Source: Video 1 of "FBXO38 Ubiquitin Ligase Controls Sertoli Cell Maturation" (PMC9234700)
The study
The authors made mice lacking FBXO38, the substrate-binding part of a ubiquitin ligase, by deleting exon 4 of Fbxo38 with CRISPR/Cas9. They compare knockout with wild-type males for growth, testis structure, sperm production and the properties of Sertoli cells.

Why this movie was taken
It is one of a pair of sperm motility movies, S1 wild-type and S2 knockout. From the file number this should be the wild-type, but nothing printed in the frames confirms the genotype. Sperm from 6-week-old males were released from the cauda epididymidis, incubated 30 min at 37 °C in medium with 0.75 mM methyl-β-cyclodextrin, and viewed on a Zeiss Axio Vert.A1 microscope. No fluorescent marker is described. Single panel; the black bands above and below are not part of the image. Frame interval and scale are not given. The round yellowish objects are not identified by the paper.

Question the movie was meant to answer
What do the released sperm look like, and do they move, and how?

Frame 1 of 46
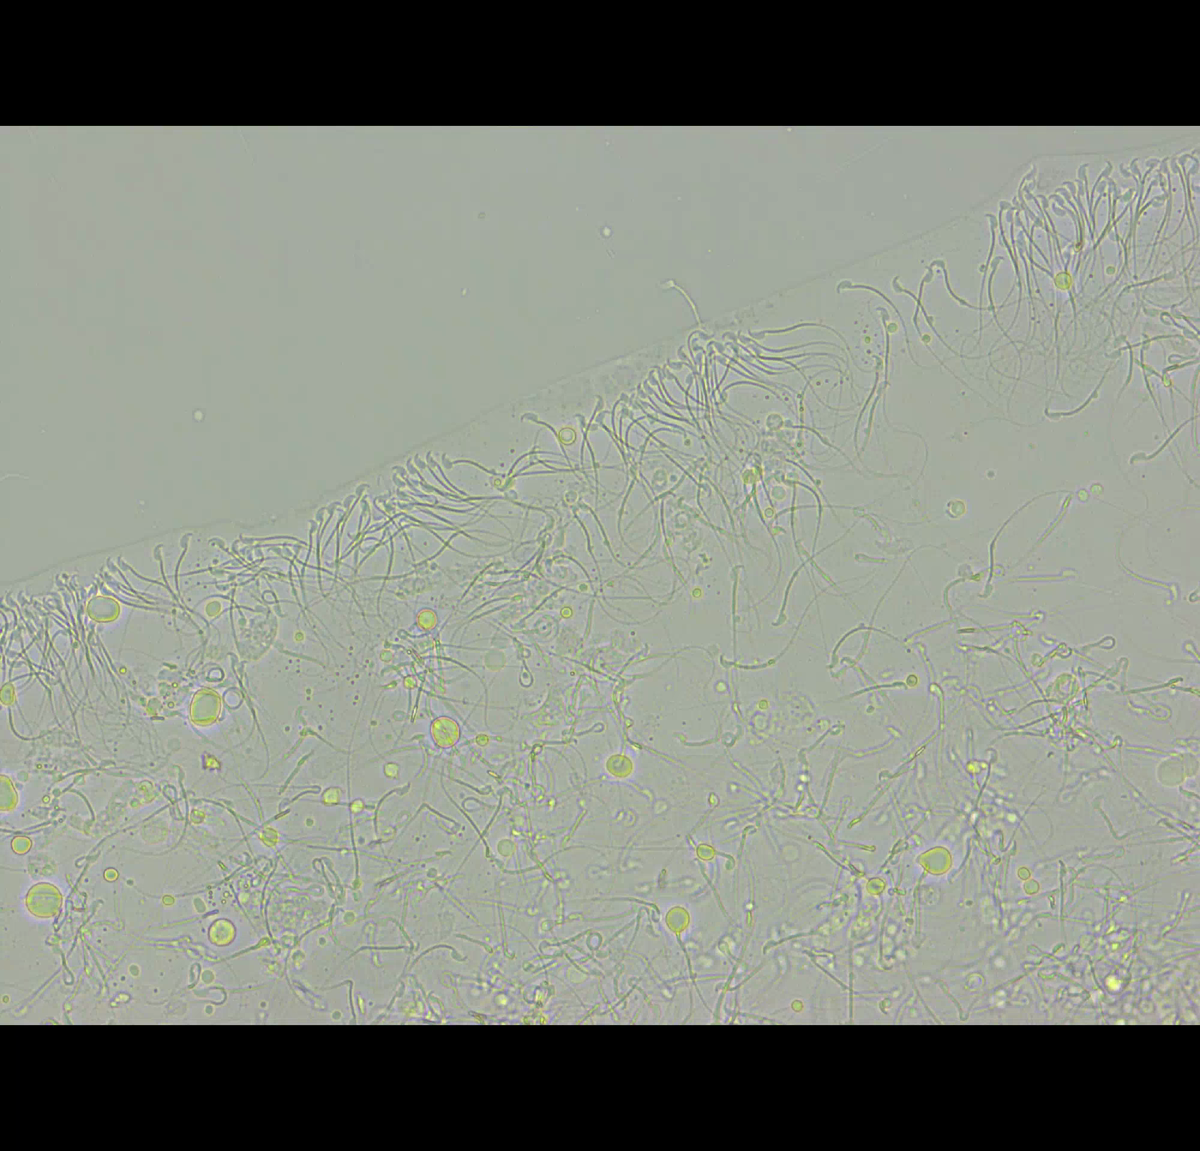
These are mature mouse sperm released from the cauda epididymidis, where they are normally stored quiescent. Each cell has a hook-shaped head carrying DNA and acrosome, a thicker midpiece wrapped in mitochondria, and a long, thin principal piece. Dynein motors slide the axonemal microtubules to bend the tail, powered by ATP from glycolysis and mitochondria. In other work, methyl-β-cyclodextrin draws cholesterol from the sperm membrane and promotes capacitation, which can make beating more vigorous. The experiment asks whether the testis and epididymis of this male, presumably wild-type, produced sperm that are well formed and can swim.

Many cells have hooked heads and long, continuous flagella, so spermiogenesis has built the basic sperm form. Along the border with a clear area, probably the edge of the fluid, sperm crowd with heads outward and tails trailing inward. That order suggests they swam there and were stopped, since sperm elsewhere accumulate at boundaries, but flow or surface tension could also have gathered them. Deeper in, sperm lie in tangles pointing every way, among round bodies; a few of these touch tails and might be lipid or cytoplasmic droplets. Some flagella are curved or looped, but one frame cannot separate a live beat from a fixed bend.

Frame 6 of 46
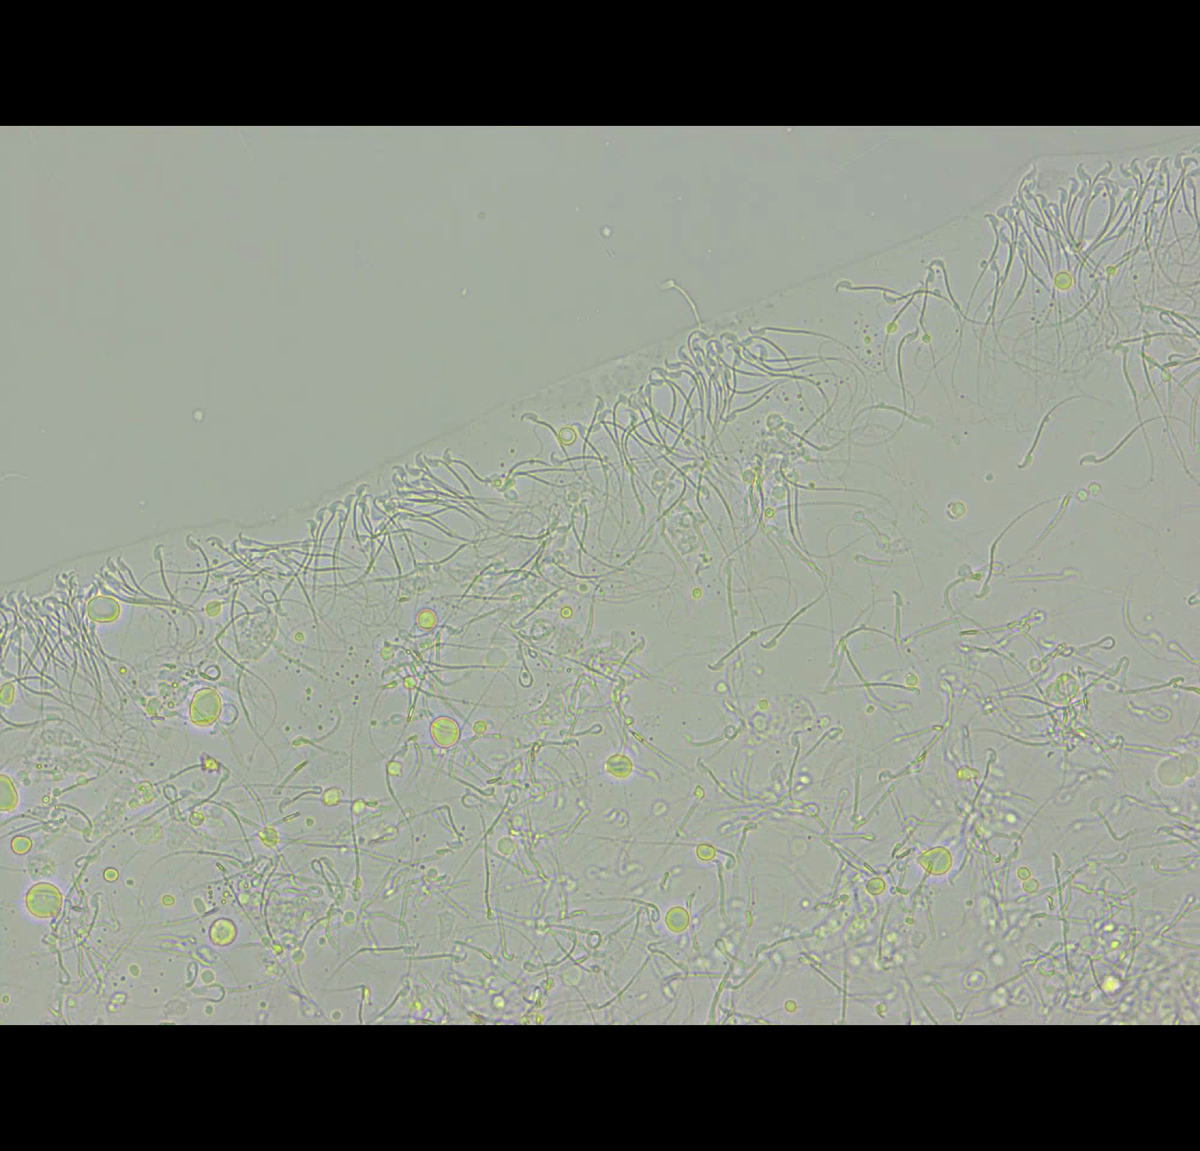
Many of these sperm are alive, and some are already swimming, which settles for them the earlier doubt about beat versus fixed bend. In the open area behind the crowded border, two cells well away from the crowd beat head-first and each advances by about one midpiece length. Two neighbours nearer the tangle swing the head and midpiece through wide arcs, from curved to nearly straight, and creep forward by half a midpiece length or less. Round bodies nearby hold their positions, and the swimmers head in different directions, so bulk flow cannot explain these movements. Dynein sliding must be switching between sides of the axoneme to reverse each bend.

Along the crowded border, most heads stay put while the tails behind them rearrange, probably pushing against an edge they cannot cross. In the gap between border clusters, two sperm are swimming toward that edge, which favours border cells having swum there.

Motility is uneven: a few sperm, including one with a tightly looped tail, barely change and may be immotile or stuck. Without a frame interval, beat frequency and speed cannot be given in real units.

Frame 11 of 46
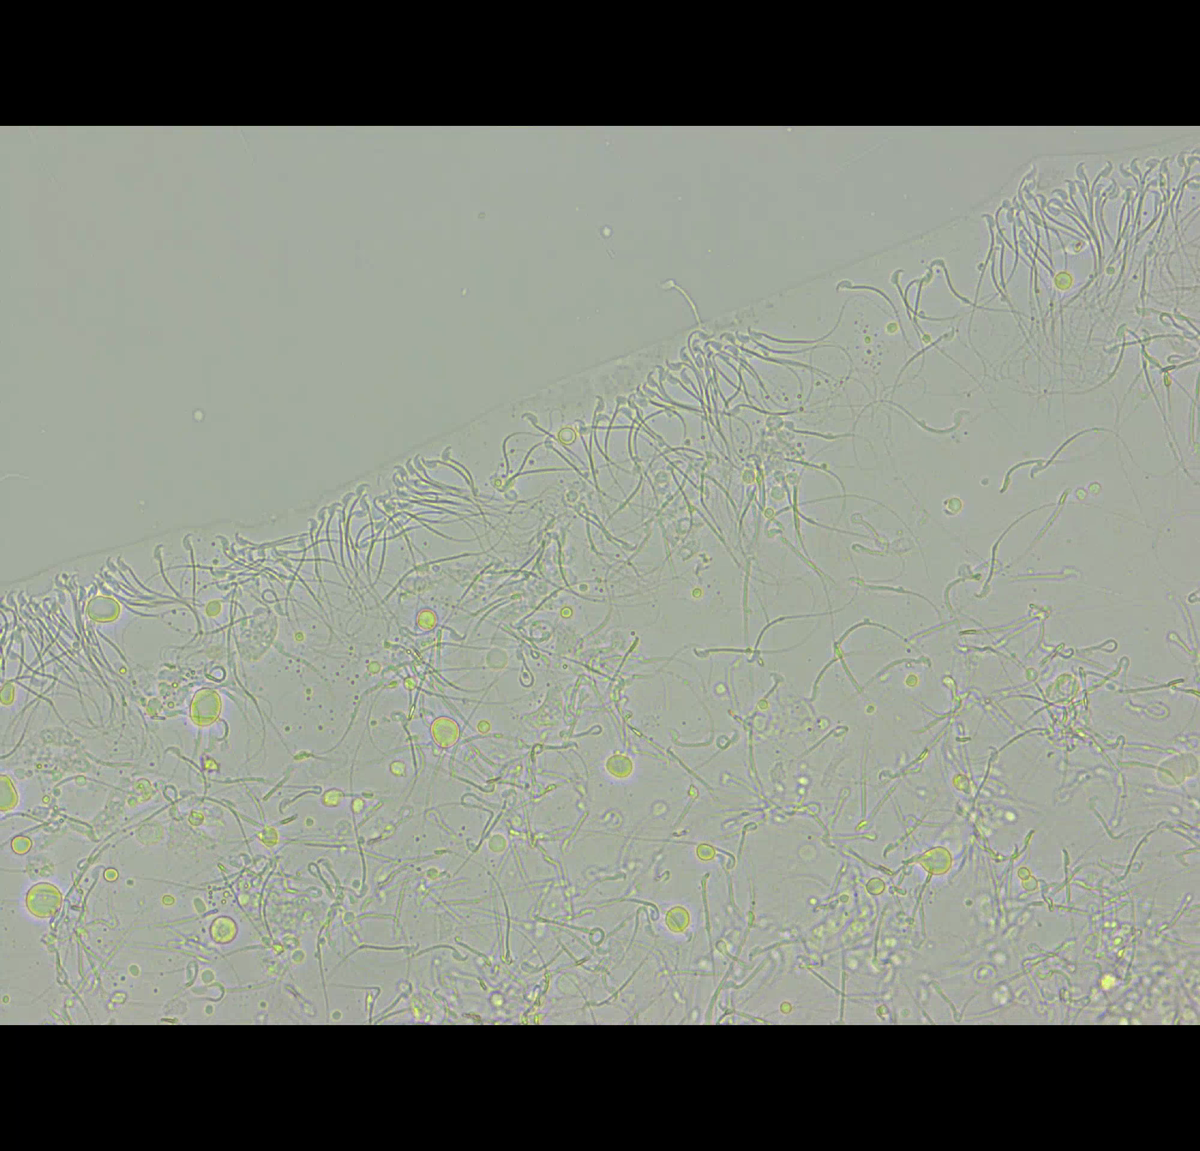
The open-area sperm combine repeated bend reversals with forward travel. The swimmer seen earlier to be moving head-first covers roughly another midpiece length, alternating between a hooked and a nearly straight midpiece, and runs up across the tail of the cell ahead, which is turning onto a new course. One flagellum there holds opposite bends along its length, as expected when dynein activity switches sides and a bend passes toward the tip. The two slower neighbours also gain ground, by less than half a midpiece length each. Their wide head swing relative to their travel could reflect deep, capacitation-related beating, or loose, intermittent contact with the glass; in other work mouse sperm do tether and release reversibly [PMC4354980].

At the crowded border, heads hold position while midpieces swing, so force goes into pushing rather than travel. In the gap, one sperm has come up to the edge and another is still crossing the open fluid toward the neighbouring cluster. One sperm lying just across the edge does not change, perhaps stranded there.

Several hairpin-bent or looped flagella keep their shape. These are probably fixed bends, from osmotic swelling, handling damage or incomplete maturation, rather than stages of a beat.

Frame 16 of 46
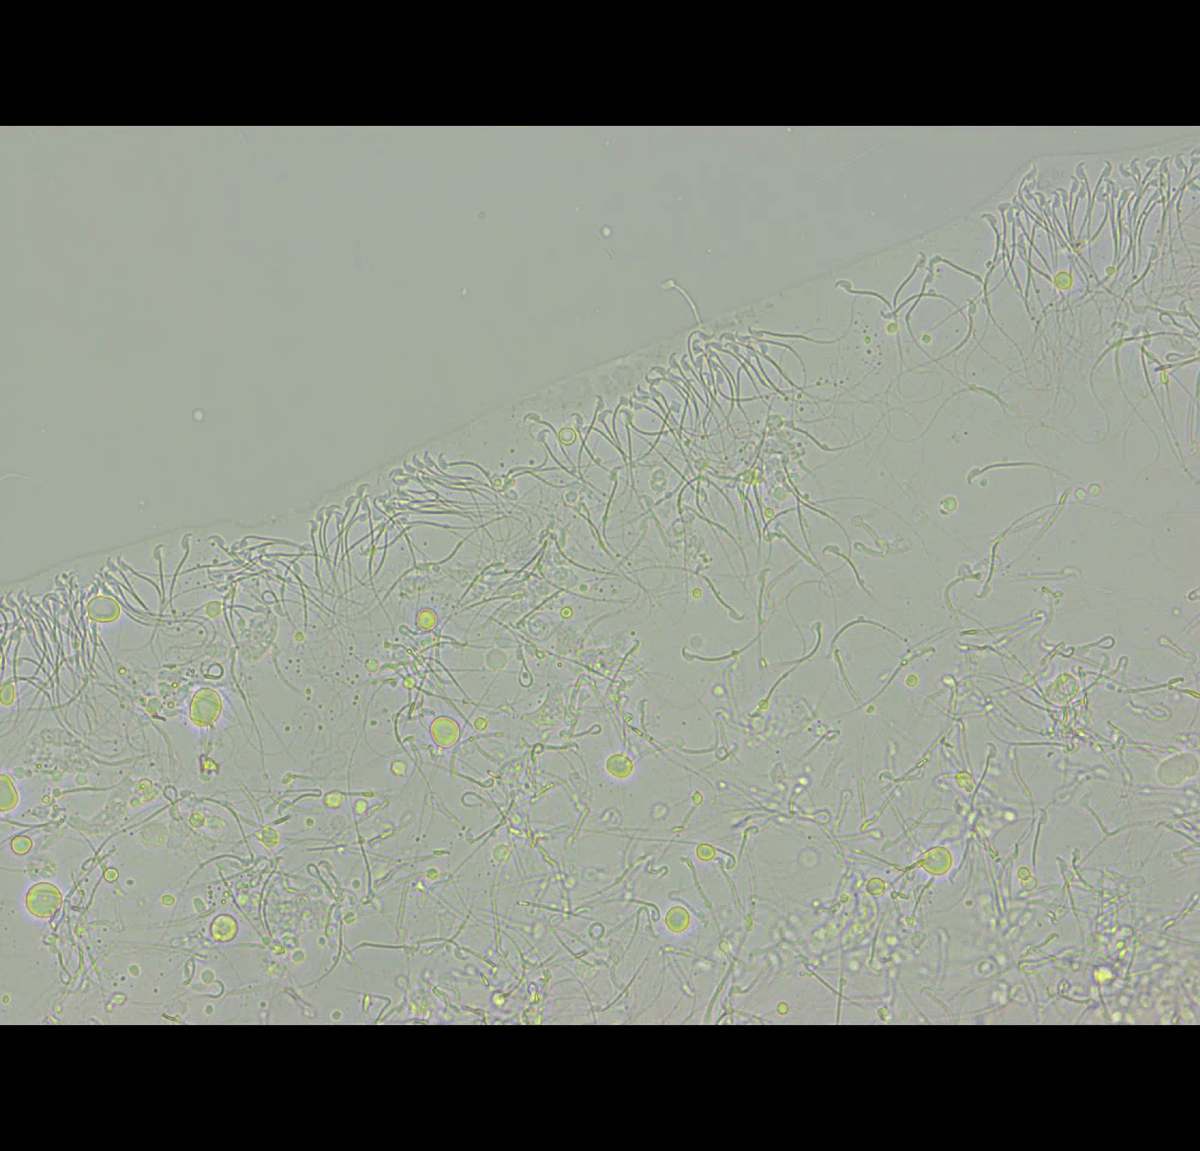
The border is still recruiting swimmers. In the gap between border clusters, a sperm that was deeper in the fluid a few frames ago now has its head in line at the edge, its tail bending from gentle curves to a sharp arch behind it, and a second is crossing toward the next cluster. Next to the large round body, a group of tails sweeps aside, curls inward and sweeps out again while the heads stay lined up. Repeated reversal with a stationary head fits continuing dynein-driven beating, and a one-way drift of fluid would not produce it. Neighbouring tails there often curve the same way, probably because packed flagella push on each other directly and through the fluid; true synchrony cannot be shown, since tail shape keeps almost no resemblance from one frame to the next and the beat is probably undersampled.

In the open area, the swimmer with alternating bends is now a simple arch and has moved on by more than a midpiece length. One of the two slower neighbours has sped up and covers a similar distance. A looped sperm slides around the rim of the oval body behind the border, keeping its loop. The tightly looped ring on that body's other side and the sperm beyond the edge remain unchanged, supporting a mixed motile and immotile population.

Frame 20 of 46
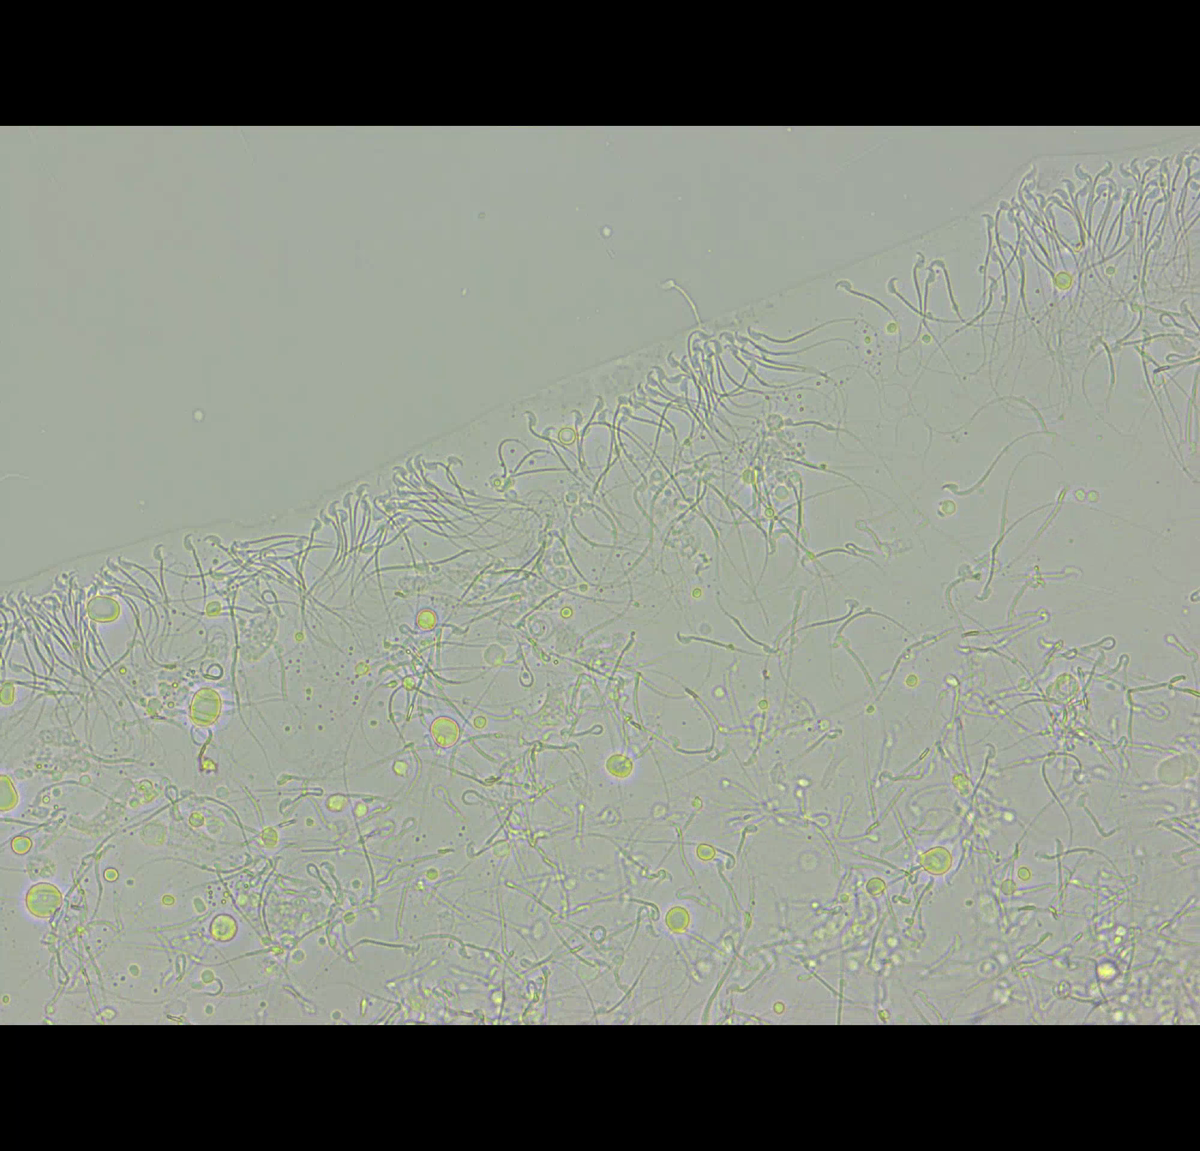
Several open-area sperm are swimming progressively, so their flagella do carry them forward. One cell holds a long, shallow S-shaped wave while its head advances by most of a midpiece length past an unmoving arched cell. Another crosses below it in a different direction and covers about a midpiece length. Different headings beside stationary bodies point to self-propulsion rather than flow. A slower neighbour behaves differently: its flagellum goes from a U-shaped bend to almost straight while its head stays within about a head length. Its motor still drives large bends, so loose adhesion to the glass or a deep, turning beat could hold it back.

Farther from the border, a sperm carrying a small clump of debris at its head moves forward while bending its midpiece from side to side, so its thrust is enough to drag the load.

Beside the small round body at the border, flagella arch over, open out and arch again. In the gap, the second incoming sperm reaches the next cluster and merges with its row. A further sperm in the open area is no longer distinct where it lay, having swum among other cells. Teardrop-looped tails are unchanged, so those bends still look fixed.

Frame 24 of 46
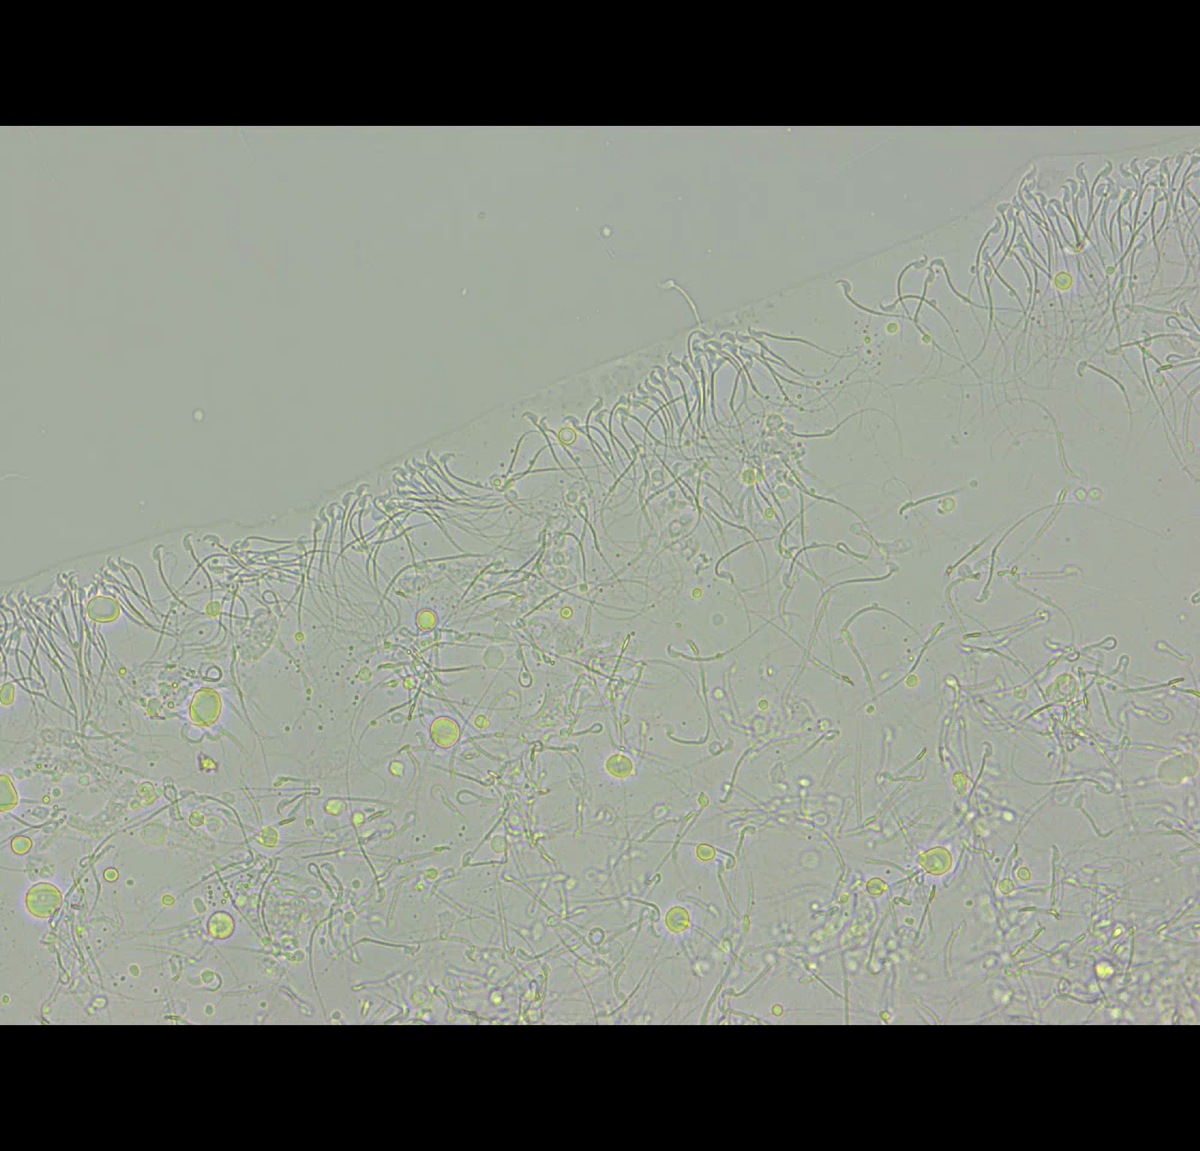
The open-area swimmers keep converting bends into travel. One advances by about a midpiece length with its midpiece alternately hooked and straight, and another runs diagonally toward a small droplet-like body, covering more than a midpiece length. Repeated bend reversal along a fairly straight path means asymmetries of successive bends largely cancel. The slow neighbour that had nearly straightened is curved again and has shifted only slightly, so vigour and progress vary between cells. Along the border, fans of tails open, close and re-curve behind heads that keep their places, again working without crossing.

A clear event lies beside the large oval body just behind the border. The looped sperm that had slid around that body was lying with its stalk between it and a debris particle; the stalk now swings off the particle, which stays put. Active bending could have pulled it free, though a push from neighbouring tails is possible. This cell keeps its loop while changing place, so a loop alone does not prove immotility. The small ring on the body's other side and the teardrop loops deeper in still hold their shape.

